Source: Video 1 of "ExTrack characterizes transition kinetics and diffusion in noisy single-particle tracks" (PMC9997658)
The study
The authors develop ExTrack, software that takes noisy tracks of single molecules and estimates how they move and how they switch between motion states. They test it on simulated tracks and on two envelope proteins in living Escherichia coli.

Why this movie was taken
It is an example of the experimental data for PBP1b, a membrane enzyme that inserts new cell wall material. E. coli (strain with msfGFP-PBP1b and mrcA deleted) lie between an agar pad and a coverslip and are imaged by TIRF. The PBP1b expression level in this movie is not stated. Grey signal is msfGFP fluorescence; cell outlines are not marked. Purple circles are probably the spots detected by TrackMate (not explained in the caption). Coloured lines are tracks, coloured by the state probability ExTrack assigns under a two-state model: blue for bound, red for diffusive, other colours in between. One frame every 25 ms (40 per second), played at 10 per second; the printed clock runs from 0 to 2.5 s. Scale bar 1 µm.

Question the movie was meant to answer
How do single PBP1b molecules move over short times, and which motion state is assigned along each track?

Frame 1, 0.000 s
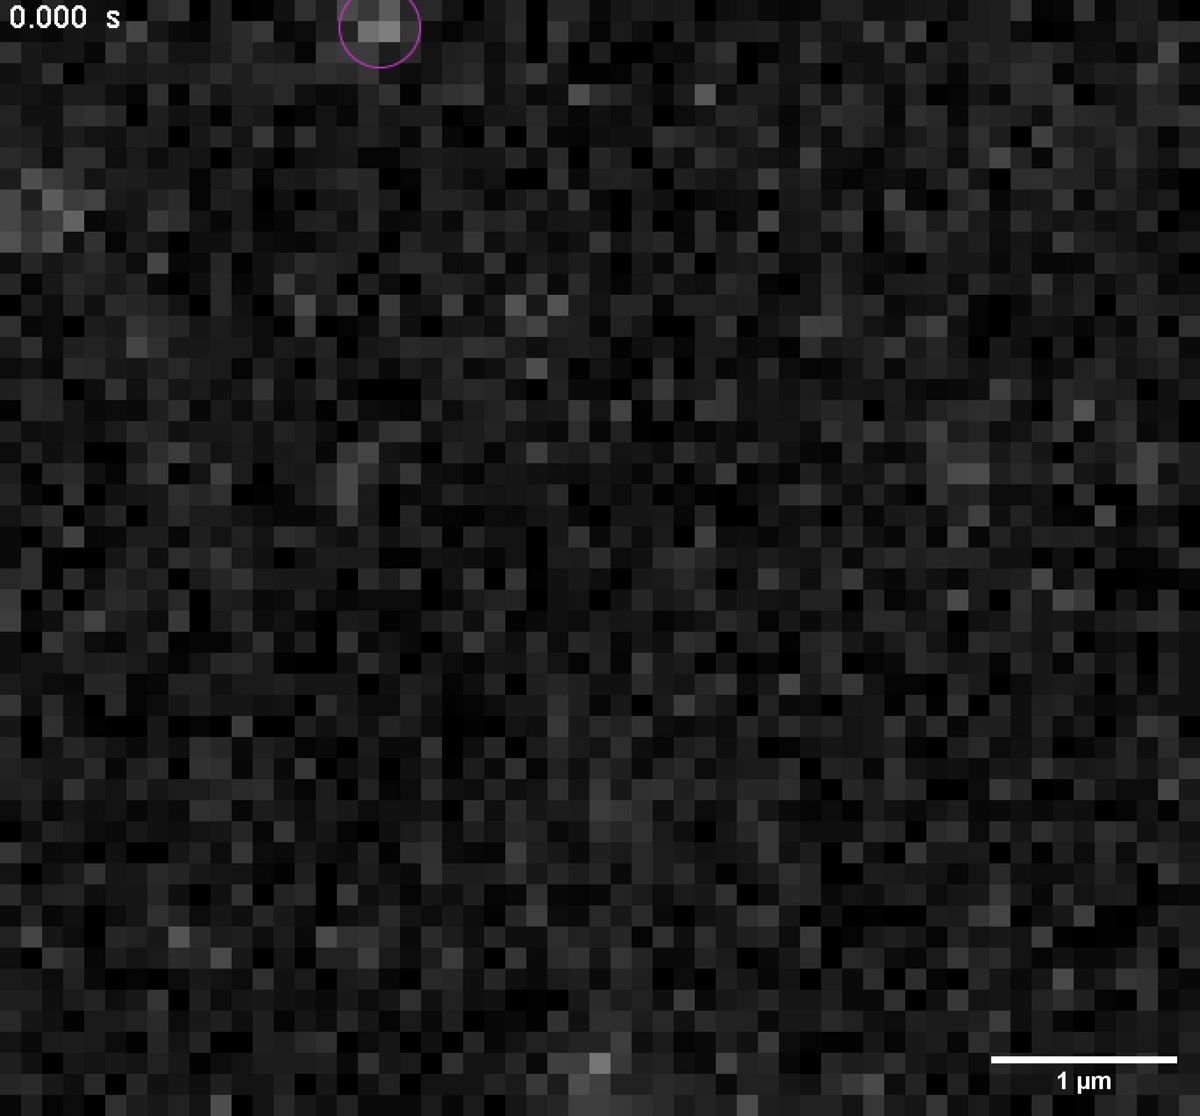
PBP1b is an inner-membrane enzyme whose periplasmic domains polymerise glycan strands and crosslink them into the peptidoglycan wall. From other work, its outer-membrane partner LpoB reaches through the wall to activate it [PMC9593243], and a single transmembrane helix lets the enzyme move in the membrane. With mrcA deleted, the cell lacks PBP1a, the other major enzyme of this class, so PBP1b must carry that essential share of synthesis.

A PBP1b molecule is thought to alternate between diffusing in search of a site and staying nearly still, probably while held by the wall or by partners during synthesis. In earlier tracking without PBP1a, about 20% of PBP1b was bound near wild-type levels [PMC7002073]. The tracks will test this from motion alone; "bound" means low mobility and does not by itself show catalysis.

At this first moment only one PBP1b spot, at the top field edge, is strong enough to be marked. It is compact, as expected for one or very few msfGFP molecules. Two other signals are unmarked: a broader patch at the left field edge, about 2 µm away, and a weak one near the lower edge. Either could be moving, dim or out-of-focus PBP1b, or cell background. Elsewhere the signal barely exceeds noise, so few molecules are detectable; low expression, bleaching or motion blur could each contribute. No track exists yet, so no molecule's state can be read, and the cell boundaries cannot be placed.

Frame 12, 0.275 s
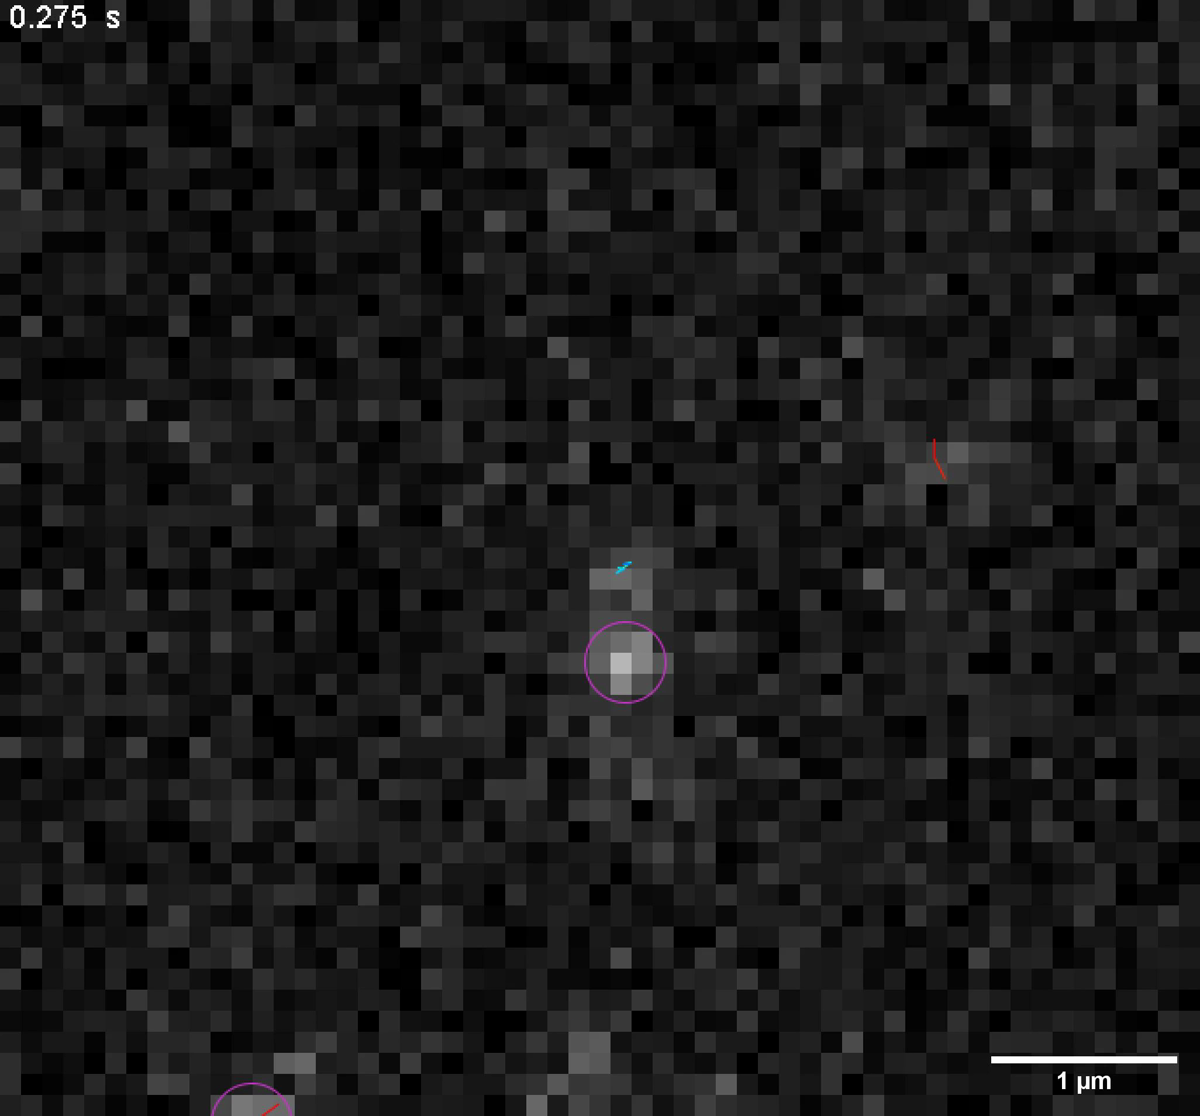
PBP1b now shows both predicted motion states side by side. Near the field centre, one molecule stays within roughly 0.08 µm over six positions from 0.125 to 0.250 s, and ExTrack scores it as mostly bound. That wander is probably close to localisation error, so the enzyme may be held by the wall or a partner. To its right, another covers about 0.2 µm in 50 ms and is scored diffusive, as expected for an enzyme searching the membrane. A third, cut by the lower field edge, also has a diffusive track.

Both inner tracks have stopped by 0.275 s, but faint signal remains at or near each, so bleaching or release is not established. The bright spot 0.5 µm from the held molecule is not joined to its track; it is probably another molecule, though a fast jump cannot be excluded.

The broad patch seen at the start was marked as a spot by 0.050 s, favouring PBP1b over cell background. The weak lower-edge signal also persists in place and is marked at 0.100, 0.200 and 0.250 s within about 0.1 µm, so it is probably a PBP1b molecule that lingers there, often too dim to detect. With only a few positions per track, these assignments remain tentative.

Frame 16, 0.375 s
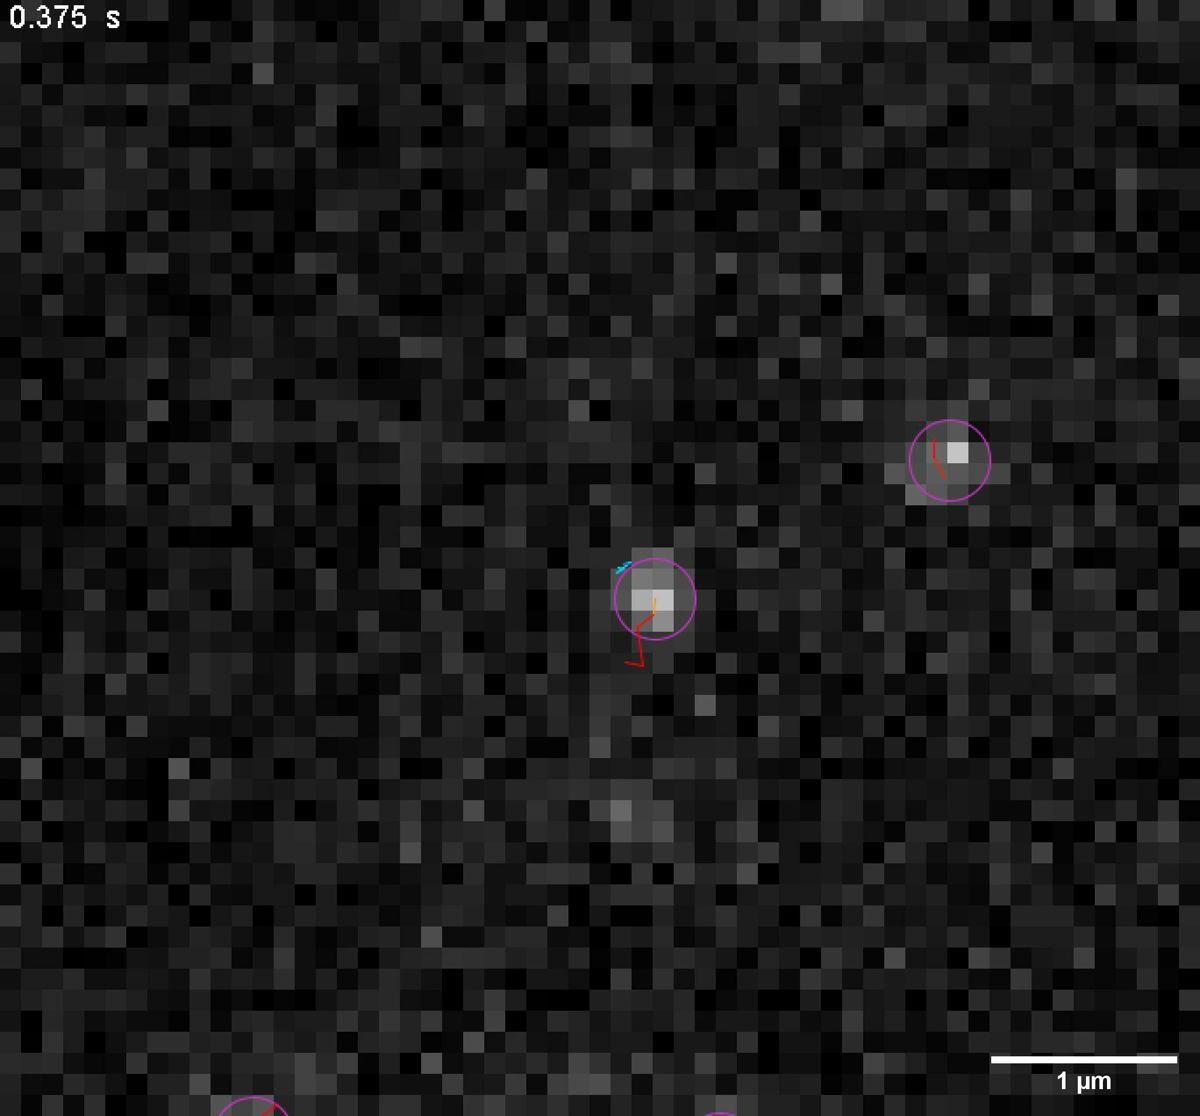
A PBP1b molecule near the field centre has moved through the membrane and may be starting to slow. From 0.275 to 0.375 s it shifts about 0.38 µm overall, in steps of roughly 0.1, 0.2, 0.1 and 0.08 µm. ExTrack scores the early steps as diffusive and only the last as intermediate. One short step could be chance within free diffusion, so capture by the wall or a partner is not shown.

At 0.300 s this molecule and signal at the held molecule's site are marked together, supporting two separate molecules and arguing against bleaching of the held one. From 0.325 s only one spot is marked, and at first it is elongated between the two sites. Their signals may have merged, so the largest step and the molecule's later identity are uncertain.

To its right, a PBP1b spot is marked at 0.300 and 0.375 s in nearly the same place, beside the earlier diffusive track. That molecule has probably dimmed intermittently rather than bleached, though a replacement is possible.

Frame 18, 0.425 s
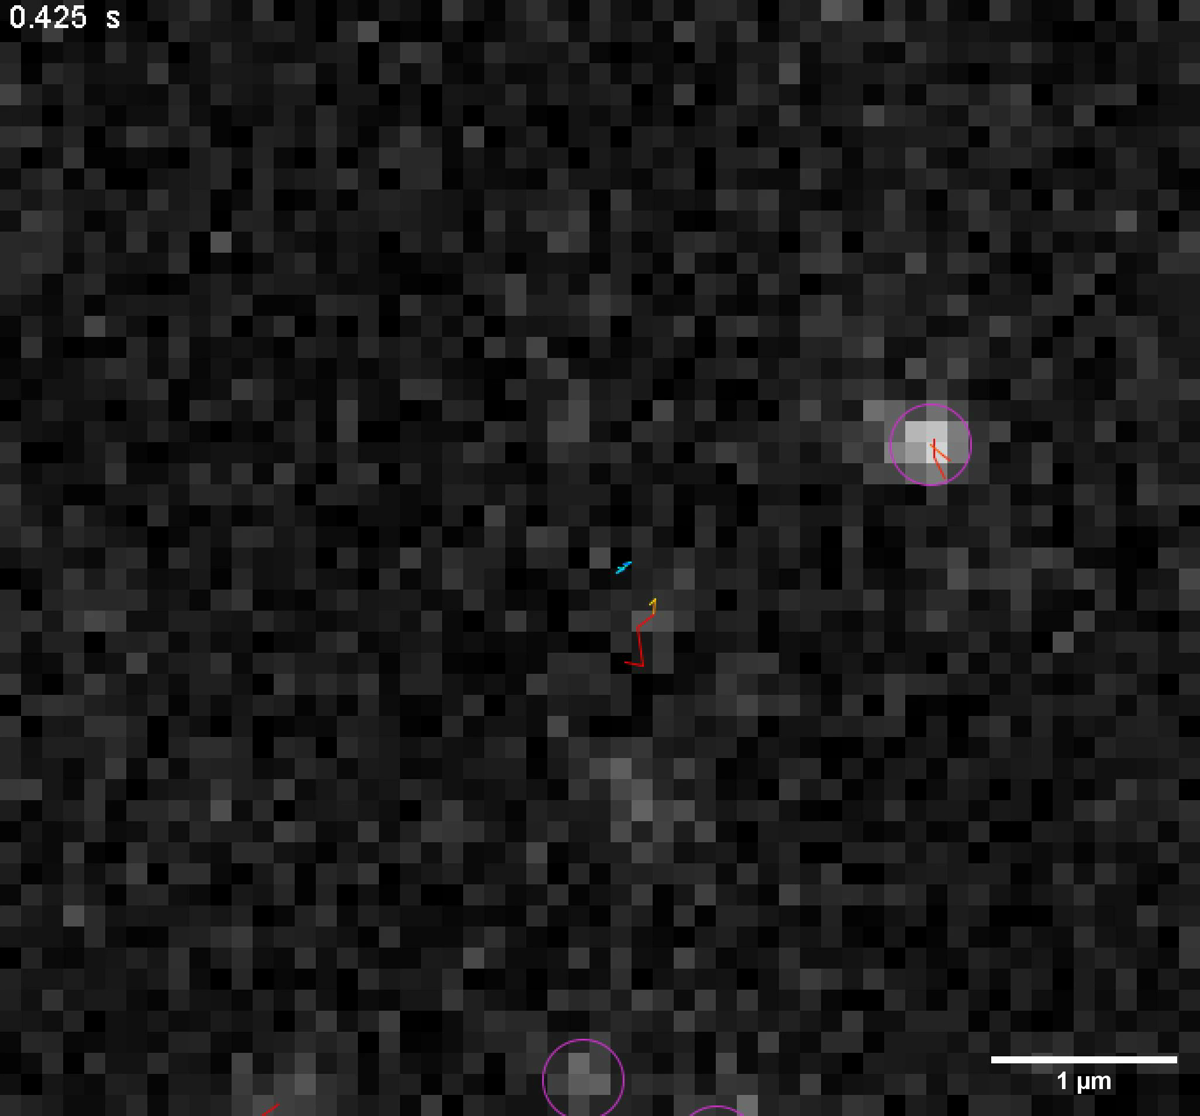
A PBP1b molecule near the field centre takes a second short step before its signal is lost, which modestly supports slowing. It moves only about 0.04 µm by 0.400 s, against up to 0.2 µm per frame earlier, and ExTrack scores this end of the track as intermediate. Two short steps still do not show capture by the wall or a partner.

The spot dims at 0.400 s and is unmarked at 0.425 s, with only faint signal left nearby. Bleaching or blinking of msfGFP is likely, but blurring from renewed fast diffusion cannot be excluded, and the possible merger with the held molecule still clouds identity.

To the right, PBP1b brightens and is tracked again, moving about 0.05 then 0.08 µm, back across its earlier track. ExTrack still favours diffusion, less firmly. This return supports one intermittently dim molecule lingering locally, although it is too brief to distinguish confinement from slow diffusion or localisation error.

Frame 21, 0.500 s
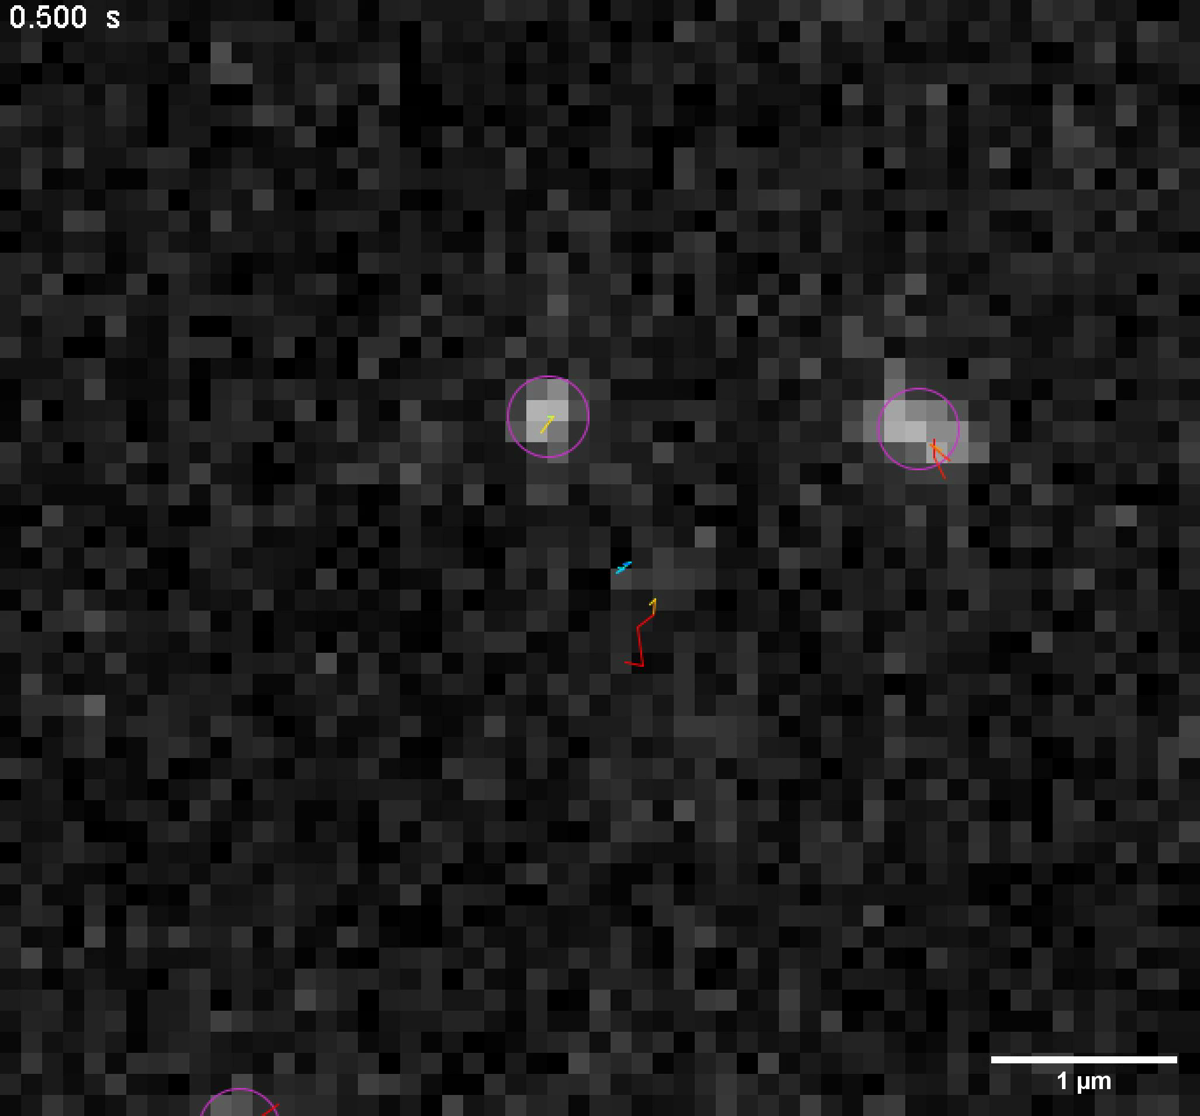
A PBP1b molecule becomes trackable above the centre and may be slowing. It first shifts about 0.11 µm, then only about 0.03 µm, while its spot brightens and sharpens. ExTrack scores the short track as intermediate. A slower molecule smears its light less during an exposure, so this would fit the start of a hold by the wall or a partner, but intensity fluctuation and localisation error explain it equally well. Faint signal was already near this site at 0.425 s, so it was possibly present but fast or dim, rather than newly arrived.

To the right, PBP1b signal stretches at 0.450 s, appears as two patches about 0.35 µm apart at 0.475 s, and is marked between them at 0.500 s as one elongated spot. This weakens my reading of a single lingering molecule: two neighbouring enzymes are probable, although one moving during the exposure could look similar. The small steps there may therefore partly reflect changing overlap, so its diffusive score is less secure.

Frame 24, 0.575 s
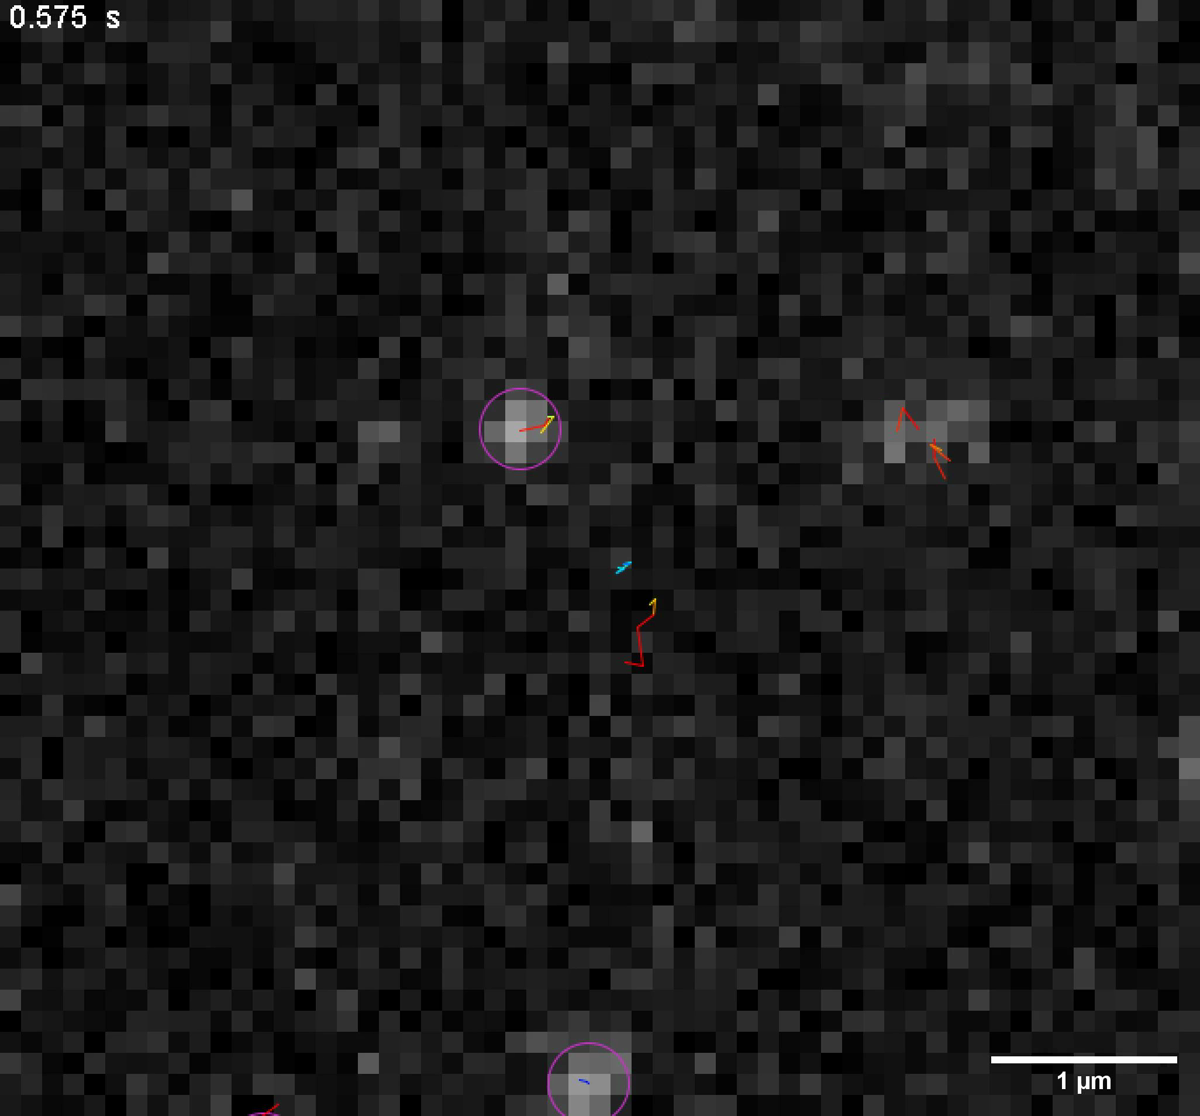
A PBP1b molecule near the lower field edge behaves as if held: from 0.525 to 0.575 s it stays within about 0.05 µm, and ExTrack scores it strongly bound. It has probably not just been captured, because weak compact signal has stayed at this place since the start and was marked within about 0.1 µm several times, most recently at 0.475 s. What changes now is brightness, which roughly doubles in place. That could be msfGFP flicker, movement toward the coverslip, or a second enzyme stopping at the same site, so the true hold may be much longer than this track. Nothing shows that it is making wall.

The molecule above the centre weakens the case for a hold. After two short steps of 0.05 µm or less, it jumps about 0.15 µm by 0.575 s, and ExTrack shifts it toward diffusive. Its pause was probably brief, or just chance within diffusion.

To the right, PBP1b takes steps of about 0.14 and 0.12 µm, scored diffusive, then loses its mark as the signal spreads into separate dim patches. That again fits two neighbouring enzymes, though motion blur with noise could also produce it.

